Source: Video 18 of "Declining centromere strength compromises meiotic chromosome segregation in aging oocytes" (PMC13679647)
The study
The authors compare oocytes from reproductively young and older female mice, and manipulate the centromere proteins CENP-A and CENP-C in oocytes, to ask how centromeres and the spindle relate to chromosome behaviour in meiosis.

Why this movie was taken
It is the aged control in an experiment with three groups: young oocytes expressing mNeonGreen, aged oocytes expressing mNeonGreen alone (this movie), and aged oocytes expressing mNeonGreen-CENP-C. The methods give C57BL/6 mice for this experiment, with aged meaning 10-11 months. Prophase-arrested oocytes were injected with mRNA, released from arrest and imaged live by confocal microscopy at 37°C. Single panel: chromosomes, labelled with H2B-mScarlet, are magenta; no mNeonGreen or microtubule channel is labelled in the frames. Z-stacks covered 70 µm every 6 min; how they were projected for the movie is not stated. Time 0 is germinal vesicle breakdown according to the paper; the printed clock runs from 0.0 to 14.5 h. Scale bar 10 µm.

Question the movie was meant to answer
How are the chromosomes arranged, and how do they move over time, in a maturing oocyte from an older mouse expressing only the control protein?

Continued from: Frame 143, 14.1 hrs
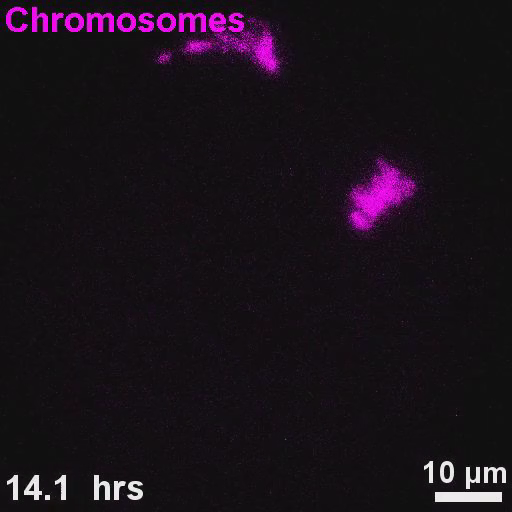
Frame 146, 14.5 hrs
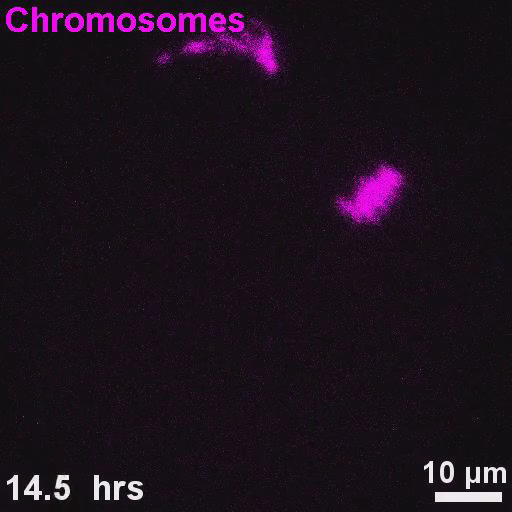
The egg ends the recording with its retained chromosomes still in what is probably a metaphase II plate, and with no sign of anaphase II. The plate keeps its size, about 11 by 7 µm, while dyads at its rim keep moving. The flared end of 14.1 h resolves at 14.2 h into an H2B-mScarlet rod about 6 µm long, lying crosswise to the plate, which merges again by 14.3 h. If the plate is edge-on, this rod runs along the spindle axis, as a dyad under pull from both poles might, but neighbouring dyads in a file are equally possible. By 14.5 h that end is rounded, and a tuft projects about 2-3 µm from the opposite end; seen only once, it cannot be called misaligned.

The polar body's chromatin stays put but keeps fading, to about two thirds of its signal at 12.2 h, which again fits a degenerating polar body beside a healthy-looking egg; its stray piece is unidentified. This aged control oocyte therefore completed meiosis I and re-formed a plate after prolonged reshuffling; its chromosome number, and any age effect, remain undetermined here.

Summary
The mouse oocyte divides its chromosomes twice without centrioles, using a spindle that microtubules build around the chromosomes. Kinetochores on CENP-A/CENP-C chromatin attach to it, while cohesin holds partners together until separase acts. Here, blurred chromatin at 0.0 h resolved into about 19 bodies by 1.8 h, close to the expected 20 bivalents. They spread, gathered into a band that stretched to about 34 µm at 3.3 h, shortened, then reshuffled through 6.1 h, probably as unstable attachments were corrected. Two bivalents on opposite sides of the core joined it by 6.9 h, while one at the array's end stayed apart from about 4.9 h. Homologues began separating at 7.0-7.1 h, and the sets were about 32 µm apart by 7.3 h. One set probably entered the polar body and lost about a third of its H2B signal from 12.2 to 14.5 h. The retained set formed a smooth crescent, probably interkinesis, loosened from 7.9 h, dispersed by 8.7 h and reshuffled again. It formed a bar by 12.2 h, probably a metaphase II plate, and held it without anaphase II to 14.5 h. Spindle, membrane and kinetochores were unlabelled, so their parts are inferred.

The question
The movie answers the descriptive question partly. Chromosomes in this aged control oocyte were scattered early, still loosely arranged at 5.3 h, and mostly aligned with an end body apart at 6.9 h. The homologue sets separated without a visible bridge or midzone laggard (7.1-7.4 h), though fast 6-min steps or dim chromatin could hide one. The retained chromosomes dispersed at 8.7 h and formed a compact, uneven array at 12.2-14.5 h. Projection, tilt and overlap prevent a reliable chromosome count or separation of dyads from chromatids. The young control movie differs in meiosis I: its array stayed near 21-22 µm long around 3 h and was a compact plate by about 5.5 h, with anaphase at 6.5 h. The aged movie with CENP-C also formed a compact plate by about 5.6 h. These single oocytes suggest, but cannot show, that ageing loosens alignment and that CENP-C tightens it.

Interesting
1. Small, dim chromatin bodies lay poleward of the core before and during anaphase (6.1-7.1 h), and a stray piece persisted beside the polar-body arch (9.1-14.5 h). The first had about half a bivalent's signal and the stray about one dyad's, so separated homologues or whole stray chromosomes fit at least as well as chromatids; I cannot link the two. In aged mouse oocytes, bivalents often split before meiosis I errors (PMC4507009), but the young control's polar body also scattered its chromosomes. Confidence is high that the late piece is separate, low on identity. Kinetochore labelling and tracking in the original z-stacks would test this.

2. Anaphase I began within minutes of a body still standing apart (6.9-7.0 h). It lay mainly sideways to the later axis of separation, so a peripheral plate member is more likely than a polar chromosome ignored by the checkpoint. Confidence is high for the timing, moderate for the position, because the spindle may have turned. Spindle-pole and Mad2 imaging would distinguish them.

3. The retained chromosomes dispersed after anaphase and took about 3.5 h more to form a bar, against about 70 min for congression reported in other young mouse eggs (PMC6680117). The young control here was also dispersed at 8.8 h and still had bodies off its plate at 14.8 h, so slowness cannot be put down to age; culture, imaging or tilt may contribute. Confidence is high for dispersal, moderate for duration. Microtubule imaging in more young and aged eggs would test this.

